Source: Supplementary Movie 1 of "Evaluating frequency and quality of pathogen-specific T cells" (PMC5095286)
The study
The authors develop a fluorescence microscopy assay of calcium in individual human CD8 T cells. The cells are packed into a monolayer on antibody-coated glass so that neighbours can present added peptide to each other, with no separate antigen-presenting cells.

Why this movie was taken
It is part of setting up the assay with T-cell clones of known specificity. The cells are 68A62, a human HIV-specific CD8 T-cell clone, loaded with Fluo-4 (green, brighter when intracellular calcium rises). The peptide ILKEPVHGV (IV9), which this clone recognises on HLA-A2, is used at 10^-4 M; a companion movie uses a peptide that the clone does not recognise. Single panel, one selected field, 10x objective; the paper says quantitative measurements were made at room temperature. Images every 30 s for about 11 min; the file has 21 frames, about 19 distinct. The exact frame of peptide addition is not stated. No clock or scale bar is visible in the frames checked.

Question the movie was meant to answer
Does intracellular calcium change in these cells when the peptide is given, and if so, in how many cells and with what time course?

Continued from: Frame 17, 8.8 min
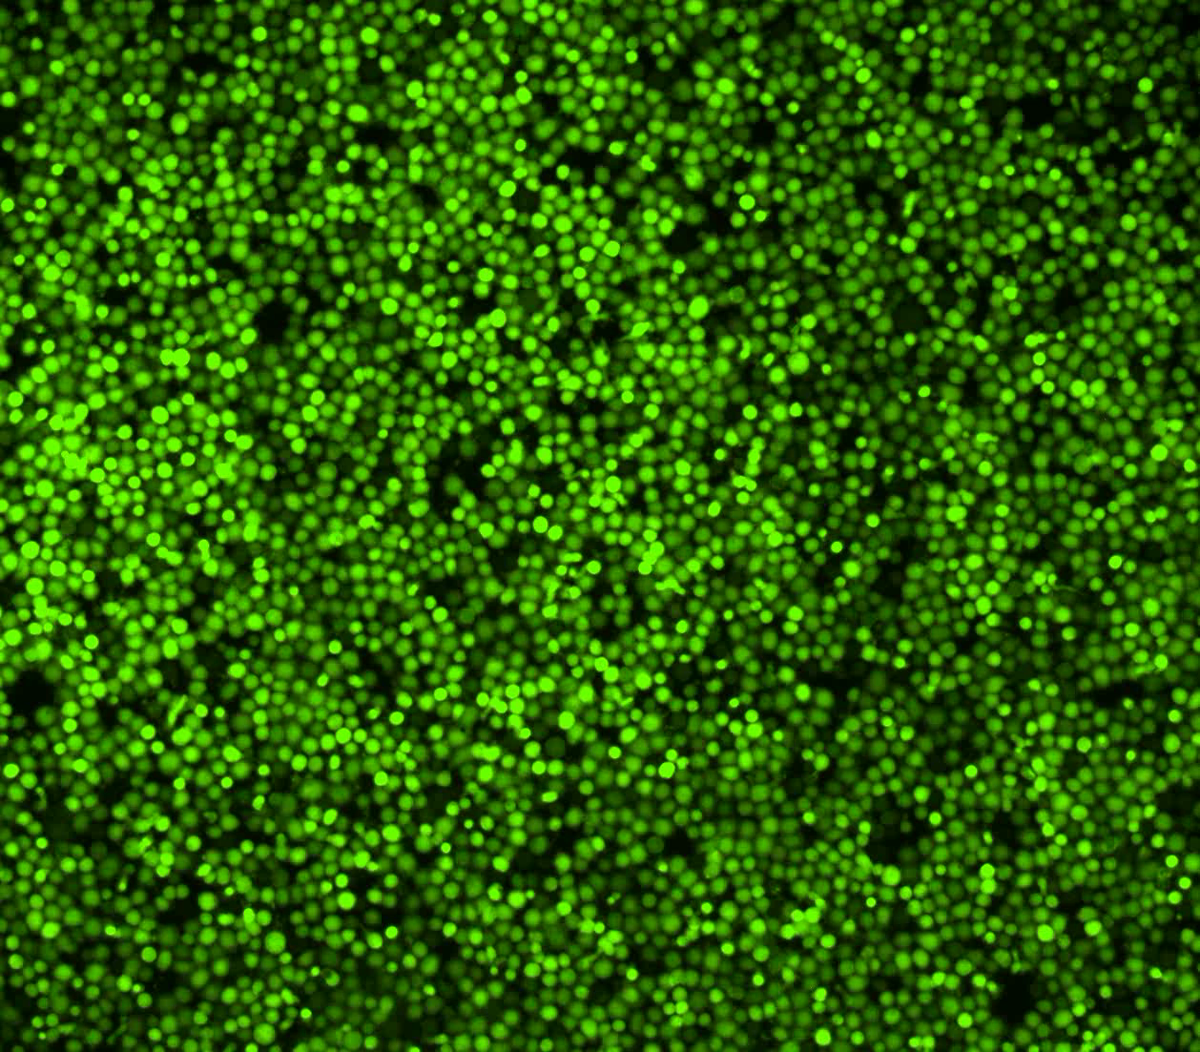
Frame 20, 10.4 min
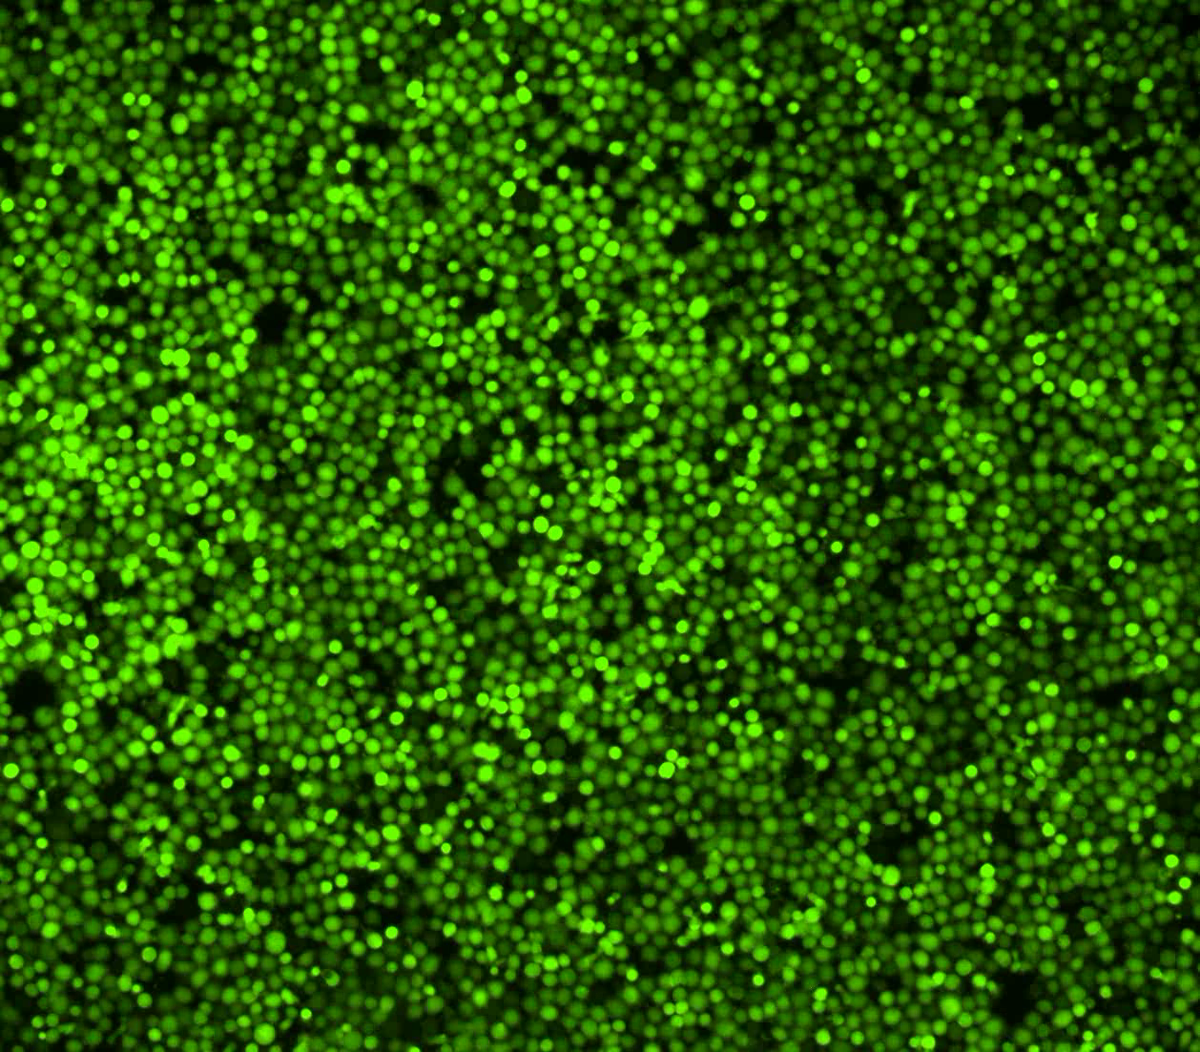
The clone continues its slow retreat from peak calcium without switching off. Between 8.8 and 10.4 min the early responders lose about another 6% of their Fluo-4 signal on average, yet most cells remain several-fold above their starting level. Receptor signalling therefore probably still supports calcium entry, with clearance slightly ahead in much of the population.

The decline remains individual: about twenty strongly bright cells lose a third or more of their signal within about a minute while cells beside them hold. Cells bright since the first frame scarcely fade, which leaves bleaching or focus drift only a small share. A few other cells brighten over the same interval. One of these had stayed near its starting level throughout and so is a true latecomer; others rise further from a level already raised, fitting renewed calcium entry, perhaps after fresh contact with IV9–HLA-A2.

Within this movie, most of the clone, about 85% of cells, has risen from rest over a few minutes, in scattered, unsynchronised steps, then sustained the response with partial decay. That share depends on where the threshold is set. The companion layer given GL9 stays quiet, which supports peptide recognition as the cause.

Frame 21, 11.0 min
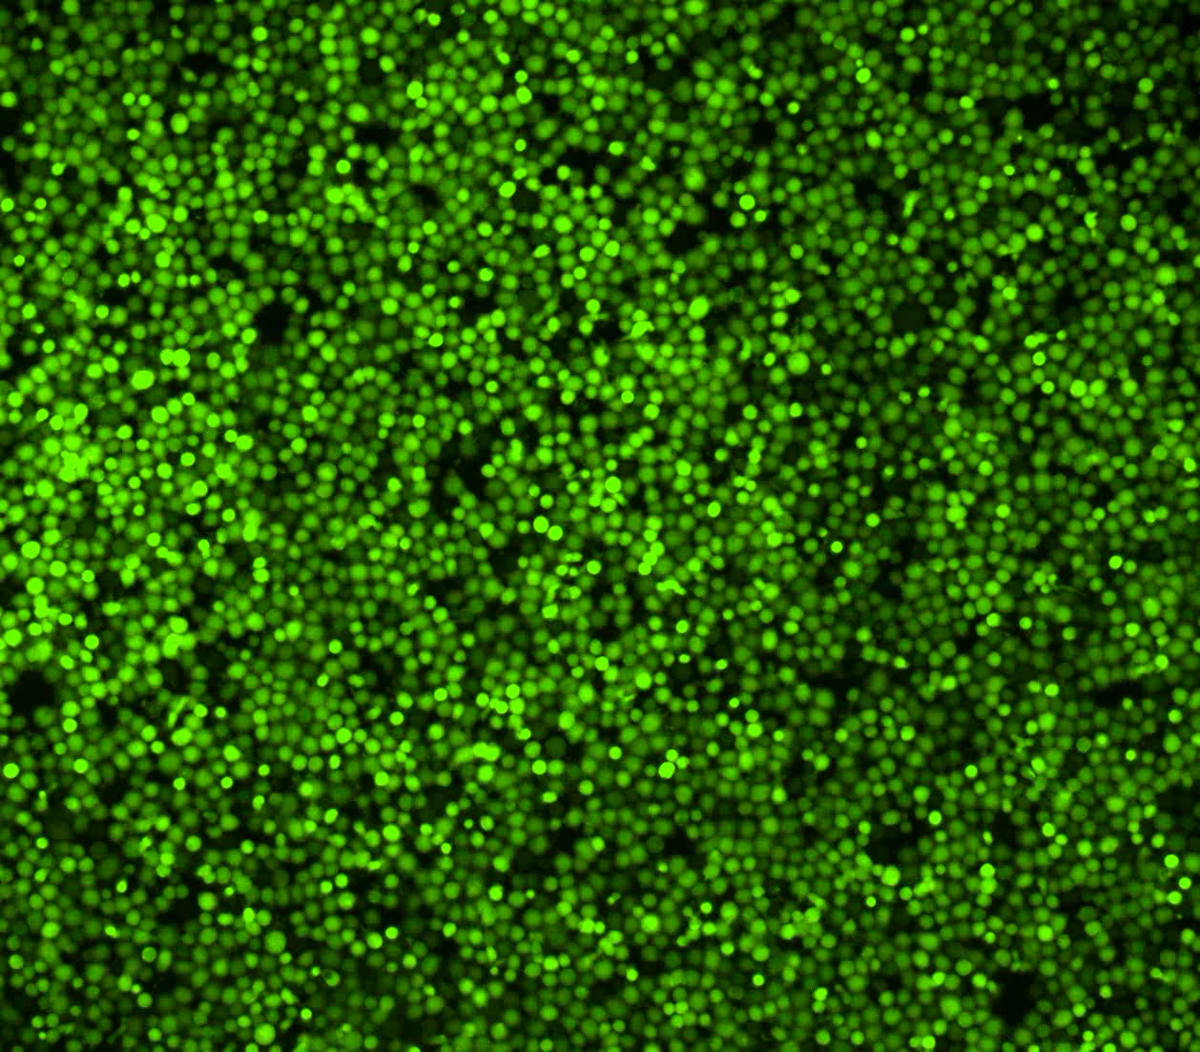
The clone is still holding a partly decayed calcium response when the recording ends. Between 10.4 and 11.0 min most cells keep nearly the same Fluo-4 signal, several-fold above their resting level, so receptor-driven entry, probably through Orai1, still nearly matches clearance. The typical early responder loses only about 1% in this interval, too little to interpret by itself.

Individual cells continue to change independently. Fewer than ten cells in the layer rise sharply within this interval, most of them from a moderate level, while the cells touching them barely change, and a similar number of brighter cells elsewhere lose signal. Nearly all the cells that rise had already responded, so renewed store release and entry is probable, perhaps after fresh contact with IV9–HLA-A2. Loss of membrane integrity could look similar, and no later frame can show whether the rises persist.

Because the movie stops before the population returns to rest, it shows when cells start responding and that calcium stays raised for several minutes, but not how long the response lasts.

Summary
IV9 binds HLA-A2 on cloned CD8 T cells, whose packed neighbours can recognise it. In T cells generally, receptor signalling through PLCγ1 empties calcium stores and opens store-operated channels built from Orai1 [PMC4440397], while pumps oppose the rise. Fluo-4 shows only the resulting cytosolic balance.

The layer was at rest to 1.1 min, apart from about thirty persistently bright cells and isolated fluctuations. About ten cells rose by 1.6 min and about two hundred (5%) by 2.2 min. The responding share reached about 60% at 3.8 min and 80% at 5.5 min, then crept to about 85%. Recruitment was fastest around 3.3 min and slowed from then on, with no travelling front, so each cell probably crossed its own threshold as it met enough peptide–HLA. The population level was flat from about 6.6 to 8.8 min because early responders were already declining while late ones climbed. It then declined modestly to 11.0 min. Cells bright from the start faded little, and the companion GL9 layer did not dim, so most of this decline is probably cellular rather than bleaching.

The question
Calcium rises in most of the clone: of about 3,800 cells, about 85% at least double their signal, a figure that shifts by several points with the threshold and with glow from neighbours. The quiet layer at 0.0 min, scattered responders at 2.2 min, most cells at 3.8 min, about 80% at 5.5 min and raised signal at 8.8 and 11.0 min show this clearly. Half of the responders start by 3.3 min and nine-tenths between 2.2 and 6.4 min; almost all are still above twice their resting level at the end, so the response lasts beyond the recording.

Attribution to IV9 recognition is supported by the companion movie: with GL9, fewer than 1% of a similar number of cells rise and no wave appears. That movie does not show that its cells could have responded. The unstated addition time still prevents measuring delay from peptide, and saturation hides the true peaks of the brightest cells.

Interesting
Cells expected to share a receptor do not start together: cells bright at 2.2 min lie beside cells that rise minutes later. Start time is unrelated to when neighbours start and almost unrelated to how many neighbours a cell has, which argues against spreading and against simple crowding as the cause. HLA-A2 level, contact quality or signalling readiness could still set the delay. The stagger is clear; its cause is not. HLA-A2 staining, or presenting uniform peptide–HLA on glass, would test this.

Some cells rise sharply late, as between 8.2 and 8.8 min and again between 10.4 and 11.0 min, while others fade beside steady neighbours. A small number fade and rise again. This could be renewed signalling, oscillation or, for rises, membrane damage. I am confident of the asynchrony, less of the mechanism. Faster, longer imaging with a ratiometric indicator, a viability dye and Orai1 inhibition would separate these.

A dim minority persists beside responders, at most about one cell in ten. Some are whole round cells with a resting signal like that of responders, so poor dye loading is not the only explanation; others may be debris or overlapped cells, and some dark patches are simply gaps, already present at 0.0 min. Surviving candidates include cells lacking surface receptor or refractory cells. I am fairly sure the minority exists, less of its size. Adding ionomycin at the end, then staining with IV9–HLA-A2 tetramer, would distinguish these explanations.

